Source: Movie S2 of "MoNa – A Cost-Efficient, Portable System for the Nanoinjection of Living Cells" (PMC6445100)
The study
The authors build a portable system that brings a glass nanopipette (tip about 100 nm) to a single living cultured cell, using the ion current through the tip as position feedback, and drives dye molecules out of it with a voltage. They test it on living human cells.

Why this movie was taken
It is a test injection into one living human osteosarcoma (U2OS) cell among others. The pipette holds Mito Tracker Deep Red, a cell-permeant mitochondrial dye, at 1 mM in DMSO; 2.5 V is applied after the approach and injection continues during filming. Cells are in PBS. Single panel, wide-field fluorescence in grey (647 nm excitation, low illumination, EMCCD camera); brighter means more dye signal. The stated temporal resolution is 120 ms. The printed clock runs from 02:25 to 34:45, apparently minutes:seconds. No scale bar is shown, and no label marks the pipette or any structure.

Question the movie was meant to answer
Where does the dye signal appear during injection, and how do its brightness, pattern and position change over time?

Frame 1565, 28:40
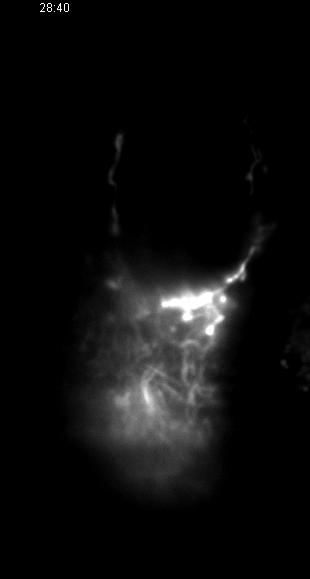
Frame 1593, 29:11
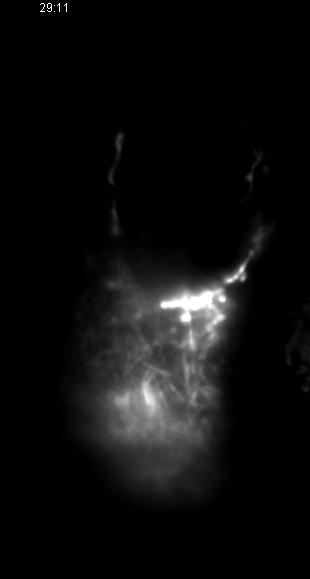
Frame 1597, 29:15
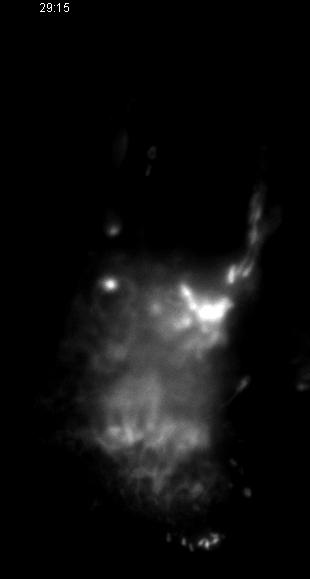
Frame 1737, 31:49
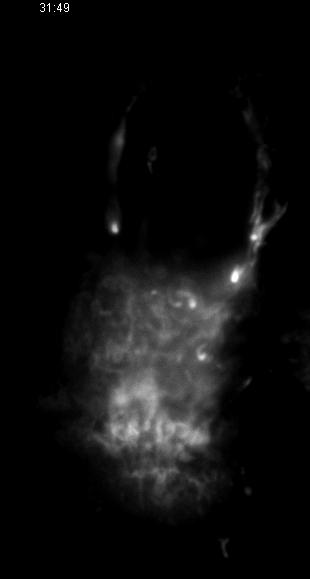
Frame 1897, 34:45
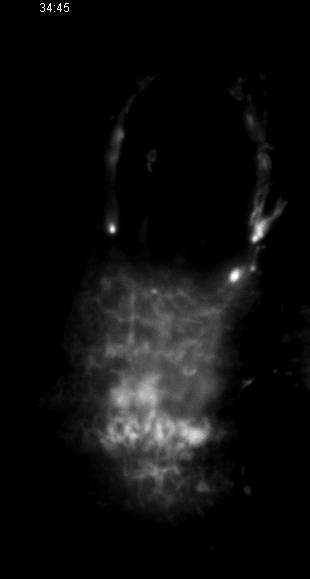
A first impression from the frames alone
The most heavily loaded mitochondria lose their dye one by one while dim neighbours stay intact. Frames: separate bright bodies and a rod disappear at different times, while fine tubules beside them remain sharp. The notes record in-place fading over about 15-20 s without spreading light, and a gain elsewhere as the far half dims. Knowledge: this dye is expected to be partly retained by thiol reaction and can be phototoxic. Inference: dye load or light may trigger all-or-none permeability transition or rupture in each organelle, releasing dye that is not covalently held. The asynchrony suggests an organelle-level threshold rather than a cell-wide depolarisation.

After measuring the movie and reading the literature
Last bright mitochondria lose dye one by one
In one overfilled, stressed cell, the brightest dye-packed mitochondria near its upper edge went dark at different moments, each within about ten to twenty seconds, while a dimmer network around them stayed visible; why they did so was not tested.

No test of mechanism is available: no potential or matrix marker, no z-stack, no inhibitor, no change of light or dose, and one cell only. What follows is timing and appearance.

One cell was filled with a mitochondrial dye for over half an hour. Late on, a few very bright bodies lay near its upper, concave edge above a dimmer network. At frame 1637, 9 automatic peaks reached grey level 200 (about 5-6 bodies). By the end 6 of 9 had fallen below 0.3 of their contrast, 2 to about 0.35, and 1 stayed bright. Of intermediate peaks, 20 of 24 were kept. Five followed events had half-loss at frames 1648, about 1700, 1723, 1732 and 1795, each taking about 10-20 s. The isolated left blob lost nearly 90% of its height almost in place with slight widening.

The movie contains its own focus control. At frames 1593-1597 focus jumps; the same blob is blurred yet carries the same fitted light as once refocused. Later losses remove the light, while the dim tubule, basal network and two bright outlying bodies persist. Bleaching would not spare an equally bright body.

The first reader's explanation is only partly supported. Depolarisation or permeabilisation of single organelles fits best, but pore opening, rupture and plain depolarisation cannot be separated. The claim that heavier dye load decides the fate is weak: one of the brightest survived, 4 of 8 dimmest peaks also vanished, every lost bright peak lay in the upper part of the cell, and upper peaks of middle brightness fell while lower ones of equal brightness stayed. Clipping at 255 prevents ranking.

The dim network may not be "intact" in function. Other losses came earlier, although one was slow (about 64 s) and both were shallow. The brightest signal had moved toward the upper edge over about 15 min, so these bodies may be the last survivors of a cell-wide failure (inference). Recapture of freed dye failed as a general rule: gain at 2 of 4 events in one body.

The authors' Fig. S1 legend reports breakdown of mitochondrial structure after about 30 min in a stressed cell, without the one-by-one sequence; the figure image could not be opened. The nearest paper I opened, PMC4244163, shows local, light-driven, reversible dye loss with TMRM; overload toxicity is also known. What is left is one example of staggered loss of Deep Red, a dye reported to be retained after CCCP. It is a new case of a known kind.

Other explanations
1. Focus or vertical motion: about 7%. The real focus jump blurs F but conserves its light; the losses do not. Slight widening during loss and the absence of z-stacks keep this open.
2. Photobleaching: about 5%. Bodies plateau and then fall at different times; H, equally bright, does not.
3. Fusion, transport or fission spreading the contents: about 10%. Possible for the star, rod and hook, which change shape; unlikely for isolated F.
4. Rupture or lysis rather than a pore: not separable; about 15%, included in the broad permeabilisation reading.
5. Bright bodies are dye-filled lysosomes or aggregates, or dim tubules are partly ER: about 10%. No second marker; the focus jump at 1595 prevents tracing F and A back to earlier tubules, so this was not tested.
6. Self-quenching: intensity may misreport dye amount; a release flash would be hidden by saturation and 4.4 s sampling. Untested.

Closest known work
Nearest: PMC4244163 (passages opened): light on TMRM-stained myotubes causes local, cyclosporin-sensitive dye efflux from mitochondrial domains. Same: asynchronous, local dye loss under illumination. Differs: reversible flickering, other dye and cell, inhibitor evidence.
PMC3587568 (passages opened): micromolar TMRM causes dye release and apoptosis; some mitochondria stay fluorescent when whole-cell signal falls. It reports this release did not need illumination. Differs: no one-by-one timing.
PMC6009383 (only abstract-length text available): irradiated CMXRos makes non-irradiated mitochondria lose potential.
PMC11853634 (passages opened): phototoxicity with red mitochondrial dyes.
PMC6383331 (passages opened): MitoTracker Deep Red stays in mitochondria after CCCP. Differs: here most light leaves F in about 12 s.
PMC9146742 (search abstract only): model of transient and permanent pore opening under photon stress.
Left as new: only an example of apparently irreversible (to the end of the movie), staggered loss of Deep Red after pipette loading.

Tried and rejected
Defocus: disfavoured by the refocus control. Uniform bleaching: rejected. Local ring of released dye: not seen, but fast spread would be missed, so no evidence either way. Brightness predicting loss: end/start ratio 0.28 above level 220 and about 1.0 below 150, but confounded with place, clipped, contradicted by H and by lost dim puncta. Brightness ranking of loss times: impossible under clipping. Recapture: 2 of 4 events for one body, inconsistent. Sharpness over the whole movie: uninformative. Tracing late bodies back across the focus jump: not possible.

